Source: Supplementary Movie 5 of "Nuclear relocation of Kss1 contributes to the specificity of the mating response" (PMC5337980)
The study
The author films living budding yeast (W303) carrying fluorescently tagged Kss1, adds mating pheromone (α-factor), and tests how signalling through the mating-pathway kinases Fus3 and Kss1 bears on where Kss1 is found in the cell.

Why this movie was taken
The cells carry Kss1-AeF-YFP, in which two activation-loop residues are mutated so they cannot be phosphorylated, and Fus3-as, a Fus3 version that can be blocked by the inhibitor NAPP1. Here the cells received only the solvent DMSO, as the control for a matching NAPP1 movie. Panels, left to right: brightfield; CFP-tagged histone (cyan, marks nuclei); Kss1-AeF-YFP (yellow, display range 100-400). Widefield epifluorescence, 40X oil objective, 30 °C. The printed clock runs from -3 to +14 min over 18 frames, so about 1 min apart; α-factor (1 µM final) is added at time 0. No scale bar is visible in the frames shown.

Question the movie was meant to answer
Does the distribution of the yellow signal, relative to the cyan-marked nuclei, change or stay the same after pheromone is added, and if it changes, when?

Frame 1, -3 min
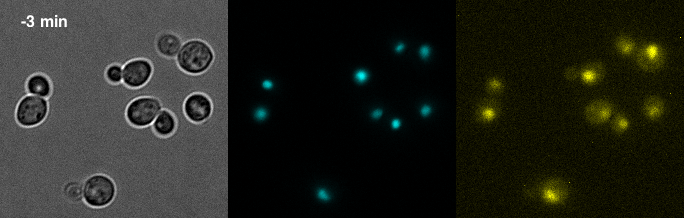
These budding yeast are growing vegetatively and have not yet been given pheromone. In the mating pathway, α-factor binds the receptor Ste2, and the freed Gβγ recruits the scaffold Ste5 and activates a kinase cascade (Ste11, then Ste7) that phosphorylates the MAP kinases Fus3 and Kss1. From other work, unphosphorylated Kss1 is largely nuclear, where it binds the transcription factor Ste12 and its Dig repressors. Here Kss1-AeF-YFP cannot be phosphorylated on its activation loop, so any relocation after α-factor must come from something other than its own activation. Fus3-as is the obvious candidate, and with only DMSO present it should remain able to signal.

At this baseline, Kss1-AeF is concentrated in the nucleus, its brightest spots coinciding with the histone-marked nuclei above a weaker cytoplasmic pool. The enrichment is strong in some cells and shallow in others, such as the larger cell of the central pair, though widefield haze blurs the exact ratio. The cells are asynchronous: small buds still lack a nucleus, while mothers with larger buds have one nucleus in each compartment, so those have already segregated their chromosomes. No mating projections are visible, as expected before pheromone.

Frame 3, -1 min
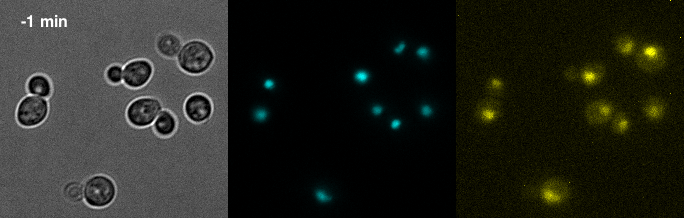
Kss1-AeF is holding a steady distribution in the unstimulated cells. In every cell its peak still sits on the histone-marked nucleus, with a weaker cytoplasmic pool around it. Where a nucleus changes outline slightly, as in the mother with the faint, out-of-focus bud, the Kss1-AeF patch stays with it. This steadiness probably reflects balanced nuclear entry and exit plus retention by nuclear partners such as Ste12 and the Digs, though the movie cannot show exchange or binding.

The small bud beside the central mother still has no nucleus and contains only dim Kss1-AeF, a useful view of the cytoplasmic pool without an overlying nucleus. Nuclear contrast in the larger cell of the central pair fluctuates from minute to minute without a trend, probably from noise or small focus shifts. A real response to α-factor would have to exceed that fluctuation and persist. The cells show no visible bud growth or new nuclear division over these two minutes.

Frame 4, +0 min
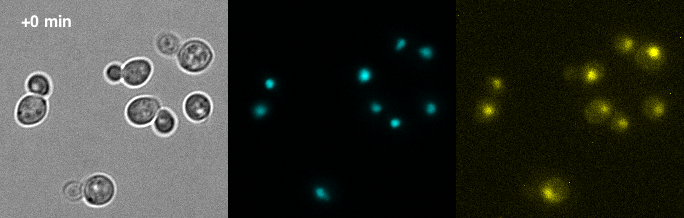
The clock has reached the point of α-factor addition, but the cells have not visibly responded. Kss1-AeF still peaks over each histone-marked nucleus, above the same weak cytoplasmic pool. Nuclei shift slightly inside several cells, including the unbudded one and the mother with the faint bud, and the Kss1-AeF patch moves with them, so its nuclear accumulation persists as the nucleus moves.

This does not yet test the pathway. In other work, receptor and G-protein activation take seconds, while Fus3 phosphorylation builds over the first few minutes, and any Fus3-dependent loss of Kss1 from the nucleus would come after that. The frame may also have been taken before the pheromone mixed in. The paler cell interiors in brightfield accompany a brighter background, so they reflect illumination, probably disturbed by the added liquid, rather than a change in the cells. This frame therefore extends the baseline.

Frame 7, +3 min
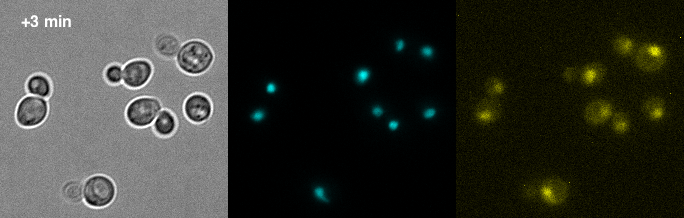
Kss1-AeF starts to leave the nucleus, or loses its retention there, within about two minutes of α-factor. Through +1 min the nuclei keep their pre-pheromone contrast. By +2 to +3 min nuclear Kss1-AeF relative to the nearby cytoplasm has fallen by about a fifth to a quarter in five of the eight nuclei that stay in focus: both compartments of the leftmost pair, both cells of the central pair and the small-budded mother. Most of that drop comes in the single minute between +1 and +2 min.

The histone spots keep their peak brightness while this happens, and the leftmost mother's even sharpens as its Kss1-AeF dims, so focus loss is an unlikely cause. The cytoplasmic signal hardly changes, which argues against bleaching, since that would dim both pools.

The loss is partial and uneven. The lowest mother and the unbudded cell still hold their full contrast, and the mother with the faint upper bud has lost little. The timing fits a trans effect of newly active Fus3, perhaps through altered Ste12 or Dig binding, since Kss1-AeF cannot be phosphorylated on its activation loop. Neither Fus3 activity nor binding is visible here. No cell has formed a mating projection.

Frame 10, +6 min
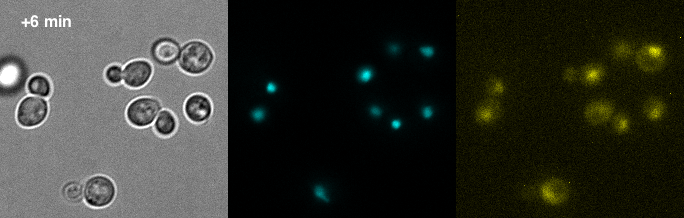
Kss1-AeF is continuing to lose its nuclear concentration, and the loss is now reaching cells that had kept it. In the lowest mother, the sharp peak over the histone-marked nucleus holds through +4 min, then flattens by +5 to +6 min into a broad band of cytoplasm around the darker vacuole. Its histone signal also softens, so defocus may contribute. The larger cell of the central pair becomes almost even, and the leftmost mother has lost about a third of its contrast although its histone stays as bright as before. Across the eight nuclei that remain in focus, the nuclear-to-cytoplasmic contrast is now about a fifth to a quarter below its starting level, while the cytoplasm holds steady. This persistence makes a real redistribution more likely than flicker.

The loss remains partial. The upper-right and small-budded mothers still show clear nuclear peaks, but both are lower than before pheromone, the small-budded mother's by about a quarter. Only the unbudded cell has not clearly changed. The upper-right mother's bud should not be counted, because its histone and Kss1-AeF fade together as it moves out of focus.

Since Kss1-AeF cannot be phosphorylated on its activation loop, active Fus3 may be weakening its nuclear retention in trans, a reading that the matching NAPP1 movie tests. No mating projections are visible.

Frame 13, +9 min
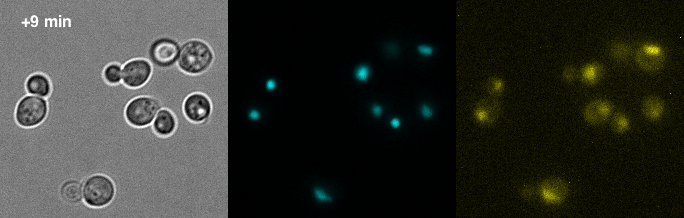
Kss1-AeF has settled at a lower nuclear level: it is no longer draining further, but most nuclei have not regained what they lost. Over +7 to +9 min the nuclear-to-cytoplasmic contrast is about a fifth below its pre-pheromone level, and all eight nuclei that stay in focus are now below their own baseline. The cytoplasmic signal is unchanged, so bleaching does not explain this.

Nuclear movement through the focal plane adds fluctuation on top. In the leftmost mother the histone spot stays soft through +8 min, then sharpens near the cell edge at +9 min, and a compact Kss1-AeF peak returns over it; yet with the histone brighter than before pheromone, that peak is still clearly weaker than at the start. The upper-right and small-budded mothers keep visible nuclear peaks that are likewise reduced. The unbudded cell now falls too, although its histone softens by +9 min, and the lowest mother stays broad around its elongated nucleus, also with a softer histone.

A fast partial loss followed by a plateau fits a new balance between nuclear retention and release. Some Kss1-AeF probably remains bound to partners such as Ste12 and the Digs, but binding is not visible. The absence of mating projections is uninformative this early, since they usually take much longer to form.

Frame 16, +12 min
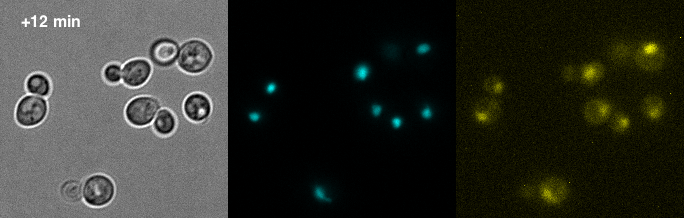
Kss1-AeF remains partly depleted from the nucleus twelve minutes after pheromone, with at most a modest recovery. Over +10 to +12 min the nuclear-to-cytoplasmic contrast is still roughly 10 to 20% below its pre-pheromone level, although every nucleus in focus keeps some peak. The smaller cell of the central pair has come back close to its starting contrast, while the leftmost, small-budded and lowest mothers have not.

Focus accounts for some of the minute-to-minute change. The unbudded cell's Kss1-AeF gathers over the nucleus again as its histone becomes more compact at +12 min, but even then its peak is lower than at baseline under a histone spot that is brighter. The leftmost mother makes the same point: its histone is sharper than before pheromone and its Kss1-AeF peak is weaker. The lowest mother remains ambiguous, with a broad Kss1-AeF band around an elongated nucleus whose histone is also softer.

The unphosphorylatable protein therefore responds to pheromone, but incompletely. If Fus3 is active, as expected in DMSO, its signalling probably releases a share of nuclear Kss1 without needing Kss1's own activation-loop phosphorylation. Pathway activity itself is not visible here, and no mating projections have formed.

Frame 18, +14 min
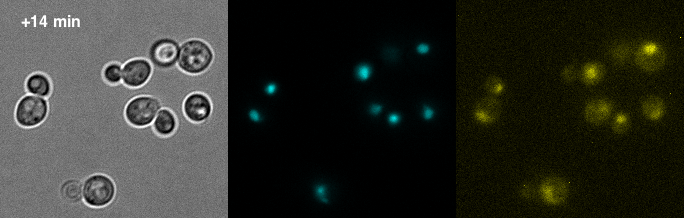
Kss1-AeF ends the movie still enriched in the nuclei, but less than before α-factor: a partial redistribution that began at about +2 min has lasted to the end. Most nuclei in focus remain about 10 to 30% below their starting contrast. The leftmost mother is among the clearest, because its histone is at least as bright and compact as at -3 min while its Kss1-AeF peak is weaker. The small-budded mother also stays about 30% down, although its histone is now somewhat broader and dimmer.

The remaining peaks show that release is incomplete. In the smaller cell of the central pair the nucleus moves toward its partner by +13 min and the Kss1-AeF peak travels with it, at nearly its original contrast. The larger central cell spreads out further at +14 min just as its histone dims, so focus exaggerates its last change.

In DMSO, where Fus3 should be active, pheromone thus appears to displace part of a Kss1 that cannot itself be activated, which fits a trans effect of Fus3 on its nuclear anchors. The movie contains no independent readout that the pathway fired: the upper-right mother's slightly pointed edge does not extend over this interval, and no clear mating projection has formed.

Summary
In vegetative yeast, nuclear Kss1 probably reflects import balanced by export, plus retention by partners such as Ste12 and the Digs. Pheromone normally activates Fus3 and Kss1 through Ste5, Ste11 and Ste7. Here Kss1-AeF cannot be phosphorylated on its activation loop, so any relocation needs another input, presumably Fus3.

From -3 to +1 min, Kss1-AeF peaks steadily over the histone-marked nuclei, about 2.6 to 3.8 times the nearby cytoplasm. Between +1 and +2 min this contrast drops in most cells. By +4 to +9 min it is about 20 to 25% below baseline across the eight nuclei that stay in focus, and it then levels off with at most a modest recovery. Cytoplasmic Kss1-AeF and histone brightness change little on average, so neither bleaching nor defocus explains the shared drop, though nuclear movement adds fluctuation. The loss is partial: every nucleus in focus keeps some peak. No mating projection forms.

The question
The distribution changes. Kss1-AeF moves partly out of the nuclei, starting about 2 min after α-factor and lasting to +14 min. Five of the eight nuclei have fallen by about 20 to 25% at +2 to +3 min. The lowest mother follows at +5 to +6 min and the unbudded cell at about +7 to +8 min, both with some help from defocus. The smaller central cell recovers almost fully by the end.

The paper's other movies, measured the same way, place this. With NAPP1 the same strain shows no median fall (late contrast about 1.0 of baseline), although three of nine nuclei drop by more than 10%. Cells lacking Ste5 (four nuclei) stay flat. Wild-type Kss1 (five nuclei) falls by about 30%, also from +2 min. So the DMSO response probably depends on Fus3 kinase activity, acts on Kss1 in trans, and is somewhat smaller than for wild-type Kss1. Each movie has few cells from one field, and none shows which binding partner is affected.

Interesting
The small-budded mother, already past Start, shows one of the earliest and largest falls (about 20% at +2 to +3 min, 30% later), whereas the unbudded cell does not fall until about +7 min. In other work, G1 cyclin-Cdk1 blocks Ste5 membrane recruitment after Start, so the reverse order might have been expected. Confidence is moderate that this mother lost nuclear Kss1-AeF, and low for any cell-cycle rule from one cell of each kind. Whi5 and a Fus3 activity reporter could relate stage to Kss1-AeF release.

The lowest mother's nucleus has a short tail already at -1 min, elongates further by about +5 min and stays long to +14 min, while its Kss1-AeF broadens. It could be nuclear rotation, microtubule pulling or early mitosis. Confidence in the shape change is moderate, and low in any link to Kss1. Z-stacks with nuclear-envelope and spindle markers would separate these.

The loss stops at a plateau rather than emptying the nuclei. A guess is that one Kss1 pool is tied to Fus3-sensitive anchors and another is held or imported independently; out-of-focus light over the nucleus could also hide a deeper loss. Confidence is low. Confocal imaging, and photobleaching of nuclear Kss1-AeF before and after α-factor, would test whether exchange speeds up.

